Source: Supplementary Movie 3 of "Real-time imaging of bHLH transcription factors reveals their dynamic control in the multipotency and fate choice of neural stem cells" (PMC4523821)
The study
The authors review their live imaging of three bHLH transcription factors (Hes1, Ascl1 and Olig2) in mouse neural stem cells. Each factor is fused to a fluorescent protein and expressed under its own regulatory sequences, so that protein levels can be followed in single living cells.

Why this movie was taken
It is the Olig2 example, one of three movies, one per factor. The cells are a self-renewing neural stem cell culture made from transgenic mice carrying an mCherry-Olig2 fusion on a bacterial artificial chromosome. Red is the mCherry-Olig2 fusion protein; its brightness is used as a readout of Olig2 protein level. It is a single-panel confocal fluorescence time-lapse. The printed clock (h:min:s) runs from 0 to 11:12:30 over 270 frames, which works out at about 2.5 min per frame. No scale bar is given. The green line at the right edge is not explained.

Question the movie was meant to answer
How does the level of Olig2 protein behave over time in individual self-renewing neural stem cells?

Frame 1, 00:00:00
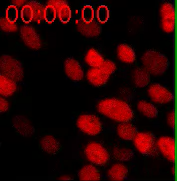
These are mouse neural stem cells kept dividing in culture, and each one reports its own Olig2 level through an mCherry-Olig2 fusion driven by Olig2's regulatory sequences. Olig2 is a bHLH transcription factor that binds DNA with a partner. From other work, it supports progenitor proliferation, partly by repressing the cell-cycle inhibitor p21, and it also specifies oligodendrocytes. Its level at any moment reflects synthesis against degradation and dilution by growth and division. Hes1, a related factor, represses its own gene and is short-lived, so it oscillates with a period of roughly 2–3 hours. The recording asks whether Olig2 in single cells pulses in this way, drifts, or holds steady, including through division.

At the start, the cells hold the fusion in their nuclei, as expected for a transcription factor: smooth oval nuclei stand out while the cytoplasm stays dark. Nearly all look like interphase nuclei, with no clear mitotic figure. The large elongated nucleus near the centre may belong to a cell late in its cycle, but size alone cannot show that. Neighbouring cells differ severalfold in signal. That could mean stable differences between cells or different phases of a fluctuation, and some faint nuclei may simply lie out of the focal plane. Only following each cell over time can separate these.

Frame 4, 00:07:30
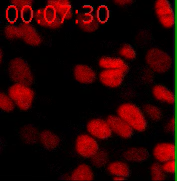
The stem cells are crawling and jostling while their Olig2 content hardly changes. Neighbours move in different directions: the bright nucleus toward the lower right travels more than its own length in 7.5 min, the large elongated one swings round, and others barely shift, so this is cell motility, not stage drift. Nuclei are probably being pulled and pushed along by the actomyosin and microtubules of migrating cells. The dimmer nucleus beside the large one lengthens as they come to lie side by side, which could be squeezing or a tilt.

Through these moves, most trackable nuclei keep their rank, bright staying bright and dim staying dim. That is expected whether Olig2 is steady or slowly oscillating, since the interval is short against a 2–3 h cycle. One faint nucleus at the right nearly vanishes and a small bright one nearby shrinks in outline; probably both are slipping out of the focal plane rather than losing protein this fast. No cell divides, and the large nucleus remains intact.

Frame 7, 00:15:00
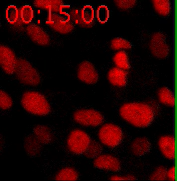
The stem cells are squeezing past one another, and their nuclei deform as they go while each keeps roughly its own Olig2 level. The dimmer nucleus that lay against the large one slides out past its bright neighbour and ends up on the other side. It is stretched during the passage and shortens once free, which favours squeezing over the tilt I had left open, though tilt may contribute. It stays dimmer than the bright neighbour throughout, so for these two the difference belongs to the cells rather than their position.

The large nucleus turns and broadens but stays intact, so it has not entered mitosis. A small spot inside it lacks the fusion, probably a nucleolus. Above it, two similarly bright, closely apposed nuclei rotate and become more compact in outline. They could be recent sisters, but no division was recorded. Their slight brightening may reflect compaction or focus rather than new Olig2. Fifteen minutes still cannot exclude a slow oscillation.

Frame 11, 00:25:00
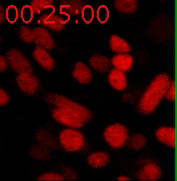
The large stem cell is driving its nucleus through a change of direction. Its Olig2-filled nucleus first tapers toward the neighbour at the right, then within about 5 min draws out into a rod, and the whole nucleus follows that end. Probably the cytoskeleton is pulling it forward or neighbours are confining it. The signal stays nearly constant and inside a sharp outline, so the envelope appears intact and this is deformation, not mitosis.

A dim cell near the upper right behaves differently and has probably entered mitosis. Its notched nucleus gives way between 0:20:00 and 0:22:30 to a fainter, nearly even area about 1.6 times larger, holding about the same total signal. That fits envelope breakdown releasing Olig2 into the cytoplasm better than defocus, although the cell was already dimming beforehand.

Elsewhere, cells slide over or under one another. At the left, a brighter nucleus crosses a dimmer one and emerges on its far side looking dimmer, perhaps because it has shifted in depth. Another pair now overlaps near the centre. The middle nucleus of the bright cluster broadens yet stays bright, which weakens my compaction explanation.

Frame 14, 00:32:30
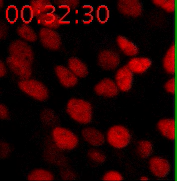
The stem cells keep exchanging neighbours, and their Olig2 levels mostly travel with them. The overlapping pair near the centre separates within 2.5 min into two intact nuclei: the dimmer one stays drawn out as it moves away, while the brighter one rounds up. They were passing over one another rather than fusing or dividing. The large rod-shaped nucleus migrates largely out of view at the field's edge, still bright and intact.

The brightest nucleus, in the cluster, pushes out a tapered end that becomes a lobe in about 5 min. The fusion stays confined within it, which fits nuclear deformation during movement through a tight space better than mitosis. The probable mitotic cell at the upper right keeps its Olig2 spread out but shrinks and fades, so it is probably leaving the focal plane; no daughters are visible.

Just below the cluster, a nucleus goes from barely detectable to clearly visible within minutes. Since mCherry needs roughly 15 min or more to mature, this is probably entry into the focal plane, not an Olig2 pulse; a small nucleus lower in the culture fades and shrinks, consistent with leaving it.

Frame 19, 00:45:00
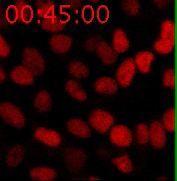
The stem cells are still sliding past one another, and Olig2 level stays with each nucleus as it moves. The bright central nucleus slips along a dimmer neighbour, lengthening as they touch and rounding again once past. The dimmer nucleus brightens somewhat, but their rank never reverses.

At the left, an overlapping pair comes apart as the brighter nucleus moves off. Two apposed nuclei above centre also separate, one staying near its place while the other moves away and narrows, so this cluster is a passing contact. A large bright nucleus comes back into view along the upper right edge; its size, brightness and path suggest it is the rod-shaped one that slid out. It is notched by 0:45:00 while its signal stays confined. The lobed nucleus in the bright cluster rounds up by 0:37:30, then tapers again. Both still fit deformation by the cytoskeleton or neighbours rather than mitosis.

A faint nucleus left of centre brightens steadily over 12.5 min as its outline sharpens, while a small one lower down fades away. These opposite changes argue against a global focus shift; individual cells changing depth is likelier, although slow Olig2 change in the first cell cannot be excluded. No division is visible.

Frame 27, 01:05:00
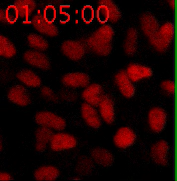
The stem cells are regrouping by migration, not division. Near the centre, three come together from different directions: a dimmer elongated nucleus moves down against the bright one, and the irregular nucleus from below slips past its round neighbour to join them about 10 min later. The resulting trio could pass for daughters, but each can be traced to a separate intact nucleus. Their Olig2 levels change little on contact.

The large nucleus at the upper right, notched at 0:45:00, smooths into an oval by 52:30, still bright, so its notch was a reversible deformation; a dimmer cell now overlaps it.

Beside the trio, a nucleus blurs and fades over about 10 min while its neighbours stay bright, probably by leaving the focal plane, though a fall in Olig2 cannot be excluded. The round bright nucleus below the trio holds its signal for these 20 min. A slow oscillation would need longer tracking to rule out.

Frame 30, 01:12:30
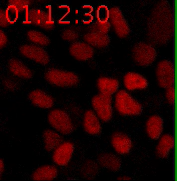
The large stem cell at the upper right appears to have entered mitosis, more clearly than the faint cell that spread near 0:22. It first separates from its dimmer neighbour with its nucleus intact and bright. By 1:10:00 its Olig2 fusion surrounds a fading core as a haze, and 2.5 min later it fills a much larger, faint, nearly even area. Nuclear envelope breakdown fits best: released Olig2 spreads through the cytoplasm, so the local signal falls mainly by dilution rather than destruction. Movement out of focus would not easily explain such a large, even spread. This is probably the cell whose nucleus was conspicuously large from the start, which would fit an approach to division. Chromosomes are unlabelled, so two daughter nuclei re-importing Olig2 would confirm this.

In the central trio, one nucleus slides up past the bright one, and the two probably swap places, although their overlap makes identities uncertain. The neighbour beneath the brightest nucleus broadens into a wedge without losing signal. These cells keep their Olig2 nuclear, showing how different the dispersal is from migration-driven deformation.

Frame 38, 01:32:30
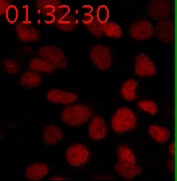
The suspected mitotic cell now appears to be dividing. Its dispersed Olig2 stays faint and even for the next 10–15 min, then by 1:30–1:32:30 resolves into two adjacent faint areas. That fits chromosome separation and cytokinesis about 20 min after envelope breakdown. Neither half yet shows a bright, compact nucleus, so re-import of Olig2 is not visible and division remains probable rather than proven.

The interphase cells keep migrating with their relative Olig2 levels broadly unchanged, but nearly all have dimmed together. Typical nuclear brightness is about a third lower than at the start. So general a fall suggests bleaching or another imaging change more than independent Olig2 turnover, though a shared decline in protein cannot be excluded.

In the central group, the brightest nucleus moves down against the wedge-shaped one and slides around it, flattening as it goes, while the wedge rounds up. The dimmer trio member meets the same cell and vanishes between 1:25:00 and 1:30:00, probably beneath it or out of the focal plane. Two bright nuclei end up indented, perhaps pressed by unlabelled cytoplasm or the centrosome region; their fusion stays confined, unlike in the dividing cell.

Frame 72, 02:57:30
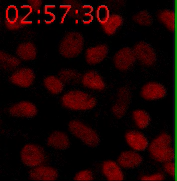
The first clearly followed division finishes, and both daughters take Olig2 back into their nuclei. From 1:42:30 a brighter focus grows at each end of the faint mitotic haze; the haze empties as the foci brighten into two compact nuclei by about 2:00. They are similarly bright at 2:05:00, which fits re-import of a shared maternal supply and near-equal inheritance.

The interphase cells hold distinct Olig2 levels with no sign of large Hes1-like pulsing. The dim nucleus left of the central cluster stays dim throughout; it can be followed back to about 0:35, over 2 h. The round nucleus below it drifts steadily and stays bright until at least 2:42:30, and traces back to the start. These spans approach or reach one 2–3 h cycle (PMC4251449), so large swings should have shown. The shared dimming of the first two hours has now levelled off. Synthesis and loss are probably near balance at a different set point in each cell, though smaller or slower changes remain possible.

Two of the brightest cells press together, indent and bend round each other, then separate by 2:42:30 with both nuclei intact and bright. A dimmer neighbour fades as it stretches, probably leaving the focal plane.

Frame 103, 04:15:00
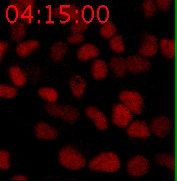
Two more stem cells appear to enter mitosis, and their Olig2 drop looks like redistribution again. The large bright central nucleus becomes a haze with a brighter core at 3:10:00 and a broad, even area by 3:12:30. Its mean signal halves while the total barely changes, which favours spreading over destruction. By 3:25:00 the area has split: one half condenses and brightens in the open, and the other emerges from beneath a bright neighbour near 3:37:30. The two compact nuclei side by side at 3:50:00 are therefore probably sisters re-importing Olig2. Farther up, a nucleus becomes bean-shaped and by 3:17:30 gives way to a wide, very faint disc that lasts about 15 min; crowding hides its outcome.

To the right, two adjacent bright cells swing round each other and a third migrates in to form a trio. All three stay bright for 78 min, which extends the evidence against Hes1-like pulsing. The incoming cell brightens gradually by about a quarter without an obvious change in nuclear size, so real Olig2 accumulation is possible, though depth could contribute. The cell beside the trio, barely visible at first, also brightens as its outline sharpens, where return to the focal plane is likelier.

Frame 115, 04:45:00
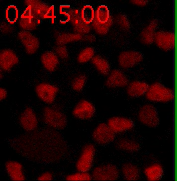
Another stem cell appears to enter mitosis, and its Olig2 signal again falls by dispersal. The large bright nucleus near the bottom stays intact until 4:32:30, but by 4:35:00 a faint, even area more than twice as wide takes its place. That sudden spread fits envelope breakdown releasing Olig2 into the cytoplasm. The area is still undivided at 4:45:00, so no daughters or re-import are visible yet.

The bright trio disperses by migration, and all three cells keep their high Olig2, now for nearly 110 min. One passes a narrow neighbour whose nucleus dims during the crossing, emerges faint on the far side, then recovers most of its brightness by 4:45:00. A reversal this fast fits a change in depth better than Olig2 turnover. Another trio member meets a dimmer round cell, and their ranking survives contact. The central bright nucleus becomes notched, then looks creased, probably folded by mechanical force; its signal stays confined, unlike that of the dividing cell.

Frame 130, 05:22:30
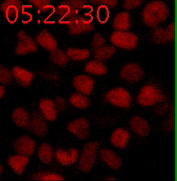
The stem cell that dispersed its Olig2 at 4:35 has completed division, giving the clearest evidence so far that Olig2 survives mitosis and is returned to the daughter nuclei. Its fusion stays as one broad area at 4:50:00, then occupies two adjacent faint areas by 4:52:30, less than 20 min after envelope breakdown. Over the next 25–30 min both contract and brighten into compact nuclei. Recovery this soon after division probably reflects mainly re-import of existing protein, although newly matured mCherry could contribute later. The sisters differ by less than a tenth in brightness, suggesting roughly equal inheritance. This traceable sequence supports the same reading of the earlier dispersals.

Interphase cells continue to hold their levels. One bright cell crosses from left of centre to the right side of the group without losing Olig2, and the bright-dim pair near the lower centre separates with its ranking intact. Another migrating nucleus dims and recovers within about 20 min, which fits passage through depth better than an Olig2 pulse.

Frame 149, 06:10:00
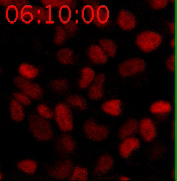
Another stem cell divides, and its Olig2 again disperses and begins to return without a lasting loss. The bright, notched nucleus near the bottom is intact at 5:40:00, but by 5:42:30 it has become a faint, even disc of more than twice the area, fitting envelope breakdown. The mean signal falls by about 60% while the total does not, so the protein is spread out rather than destroyed. That area lengthens by 5:55:00 and splits into two by 5:57:30, about 15 min after breakdown. By 6:10:00 both are gaining signal, the upper more clearly, so nuclear re-import has probably begun but is not finished. The notch before division could reflect centrosomes pressing on the envelope, as happens in prophase in other cells, but notched neighbours did not divide.

Interphase cells still hold their levels: an isolated dim nucleus right of centre stays dim for all 47 min as it elongates, while the large bright one above it stays bright as it migrates. At the right, a bright nucleus with a tapered tail resolves into two intact nuclei that slide apart, so an overlapped neighbour probably formed that tail.

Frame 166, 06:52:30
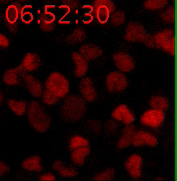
Two more stem cells appear to enter mitosis, and both lose nuclear Olig2 signal by dispersal. A dim, bean-shaped nucleus below centre gains a halo by 6:15:00 and becomes a broad, very faint disc by 6:17:30. By 6:30:00 the disc has resolved into two adjacent faint areas, and two small dim nuclei lie there at 6:52:30. They are probably daughters re-importing a modest maternal supply, though depth could also keep them faint. To their upper left, a round bright nucleus is intact at 6:37:30, spills its signal around a remaining core at 6:40:00 and is a faint, even disc by 6:42:30, still undivided at the end. That sequence fits envelope breakdown.

The daughters of the division at 5:57 persist as separate nuclei. The upper has brightened, probably through continued re-import, but the bright nucleus now touching it appears to be a migrant rather than its sister.

Right of centre, two nuclei replace one faint nucleus within 7.5 min. Without a preceding disc, migration or a depth change is likelier than division. The large dim interphase nucleus at the left still holds its low level, supporting cell-specific set points.

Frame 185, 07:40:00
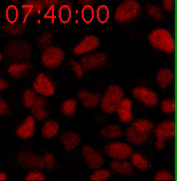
The stem cells return Olig2 to small nuclei after division while another cell appears to disperse it. The two dim nuclei left by the very faint disc below centre move apart, enlarge and gradually brighten over 47 min, strengthening the case that they are sisters. Re-import probably contributes early; new synthesis, mCherry maturation or depth could explain some of the later gain. The other disc breaks up by 6:55:00, and a compact nucleus has formed in its place by 7:07:30. A fainter area beside it, partly hidden by neighbours, becomes a second distinct nucleus by about 7:27:30, so this cell too has probably divided.

At the upper left, one of two stacked nuclei becomes a broader, much fainter disc between 7:32:30 and 7:40:00, fitting a new envelope breakdown. The brightest cell at the right disappears after 7:27:30; it may have dispersed or left the focal plane, but overlap prevents a choice. Nearby, a bright cell and its larger, dimmer neighbour keep their ranking as they migrate together, again consistent with sustained interphase levels.

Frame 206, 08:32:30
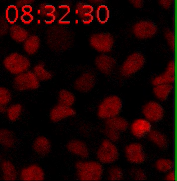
One division finishes in this interval and another cell appears to enter mitosis, again with Olig2 spread out and recovered rather than lost. At the upper left, the faint disc seen at 7:40:00 gives way to weak patches that brighten from about 8:05:00, and by 8:32:30 two similar, compact nuclei lie side by side. They are probably sisters re-importing maternal Olig2, though a faint neighbour there makes their identity uncertain. Just to their right, a nucleus is blurred but still distinct at 8:15:00, then replaced by 8:25:00 with a wide, very faint disc that persists, fitting a new envelope breakdown.

At the right, a very bright nucleus emerges within 10 min, rounds up and keeps its level for about 40 min. It may be the bright cell lost after 7:25:00, which would favour concealment or a depth change over dispersal. Two dim interphase nuclei above centre stay dim for all 52 min while a large nucleus below them stays brighter, extending the evidence for sustained, cell-specific levels.

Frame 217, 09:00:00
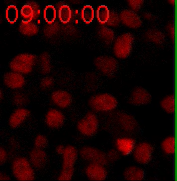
One dim stem cell above centre, steady until 8:32:30, appears to enter mitosis. By 8:35:00 its nuclear Olig2 has spread into a wide, very faint disc, and by 9:00:00 two barely visible areas lie there. This fits envelope breakdown followed by chromosome separation within about 25 min, with re-import not yet evident. Its dim companion keeps its nuclear signal. The earlier disc at the upper left gives way to two weak, neighbouring nuclei by 9:00:00, probably daughters regaining Olig2.

The very bright right-hand nucleus loses about a quarter of its brightness within 2.5 min, by 8:35:00, and shrinks away; a nucleus as bright as before reappears just below within 5 min, by 9:00:00. If it is the same cell, movement in depth fits better than an Olig2 pulse, because mCherry matures too slowly.

A bright cell migrates about three nuclear lengths leftward past several neighbours without obvious Olig2 loss. Below centre-right, a dim pair blurs into a broad haze, which could be another envelope breakdown or defocus.

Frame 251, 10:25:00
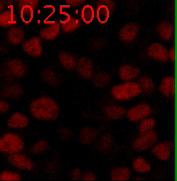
The stem cells complete at least one division in this interval and probably a second, each dispersing Olig2 and then returning it to paired nuclei. The haze below centre-right was probably envelope breakdown rather than defocus. It is an even disc at 9:02:30, resolves into two adjacent faint areas by 9:17:30, and forms two narrow, parallel nuclei of similar brightness by 9:42:30. Both are brighter by 9:52:30, which fits near-equal inheritance and continued re-import, with newly matured mCherry possible later. At the upper right, a large round nucleus, intact at 9:32:30, is a wide, faint disc by 9:37:30; two faint areas at 9:52:30 have brightened by 10:10:00, probably as daughters. The cell beside the brightest nucleus is intact at 9:02:30 and a faint disc at 9:05:00, staying so for nearly 20 min, but crowding hides its outcome.

The brightest nucleus nearly disappears between 9:35:00 and 9:45:00, is very bright again by 9:52:30, then shrinks and dims through 10:22:30. Such reversals make depth changes likely, although its identity is uncertain. The interphase population still spans high to low Olig2 levels without synchronous change.

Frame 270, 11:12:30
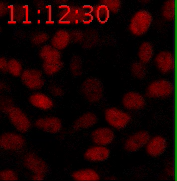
The stem cells end the recording by migrating while their Olig2 levels largely hold, and I see no convincing new division. One bright cell travels about four nuclear lengths from the upper left toward the lower right between 10:40:00 and 11:12:30, crossing dimmer neighbours and dimming only by some 15%. The dim cell it passes stays dim. A faint, round nucleus near the centre persists for at least 20 min without splitting, so it is more likely a low-Olig2 interphase cell than a mitotic one. At the lower right, a nucleus with a long tail at 10:50:00 is compact by 10:57:30, probably through deformation or separation from an overlapped neighbour. The bright cell above it rounds up and dims by about a quarter, so depth or a small Olig2 decline both remain possible.

Across 11 h, Olig2 appears mostly sustained at different levels between cells, with abrupt nuclear drops at mitosis and recovery in daughters. Hes1-like large pulses look unlikely, but a few cells drift up or down by up to about half over one to two hours, so slower fluctuations are possible; depth changes and cell losses keep them unresolved.

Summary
These neural stem cells make Olig2 and concentrate it in the nucleus, and the level of the mCherry fusion there reflects synthesis against degradation, dilution and division. From 0:00 the cells crawl past one another, their nuclei squeezing and bending, while Olig2 level mostly travels with each cell. Bright and dim neighbours usually kept their rank, in a few cells for about 3 h.

The large, abrupt nuclear losses occurred at mitosis. Probable envelope breakdown (perhaps at 0:22, clearly near 1:10, then repeatedly from 3:10 to 9:37) spread Olig2 into a faint, wide disc. Mean signal fell by half or more, but total signal fell far less or not at all, so this is mainly redistribution. Two areas formed about 12–20 min later, then condensed into nuclei. The divisions at 1:10–2:05 and 4:35–5:22 were clearest, each giving two similarly bright daughters.

Typical nuclear brightness fell about 40% in the first 2 h, in nearly all tracked cells, then stayed roughly level to 11:12. Bleaching approaching balance with new synthesis is a likely cause, but a shared fall in Olig2 is not excluded, so absolute levels hours apart cannot be compared directly.

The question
The movie answers this partly. Between divisions Olig2 is sustained at different levels in different cells, without large rapid pulses. One dim cell stayed dim from 0:35 to 3:50, and one bright cell kept its relative level from 0:00 to about 3:00, each about one 2–3 h Hes1 cycle (PMC4251449). At division the nuclear signal falls by dispersal and recovers in daughters (1:10–2:05, 4:32–5:22, 9:02–9:52).

Slow change is visible in some cells. One rose by about half from 2:02 to 4:07 and fell back by about a quarter by 5:40 without an obvious change in nuclear size. Olig2 is reported to oscillate in undifferentiated progenitors (PMC12546922), with a published period of roughly 5–8 h. This cell fits that, but one cell in one focal plane neither establishes nor excludes it. Deciding needs tracked, volume-integrated traces corrected for bleaching.

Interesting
1. Olig2 shows no visible enrichment on chromosomes in mitosis: the discs look nearly even (4:35, 6:42). Most of it may leave DNA, as most transcription factors do (PMC10425459), so daughters would have to rebind their targets. I am moderately confident, since weak binding would be missed. Adding H2B-iRFP and measuring chromosome-to-cytoplasm ratios and FRAP would test this.

2. Sisters begin within about 10% of each other (2:05, 5:22, 9:42), suggesting equal inheritance, so differences between cells may arise later. Confidence is low to moderate, with few traceable pairs. Tracking sisters in three dimensions for a full cycle, with fate markers, would show when they diverge.

3. Nuclei lobe, notch and recover without division (0:25–0:52, 4:45), yet several were notched or bean-shaped just before dispersal (3:15, 5:37, 6:10, 8:17). Cytoskeletal force or crowding could drive the first, and centrosomes pressing on the envelope the second. I am confident of the shapes, not their cause. Brief myosin II or dynein inhibition, sparse plating, and lamin and centrosome labels would help separate these causes.

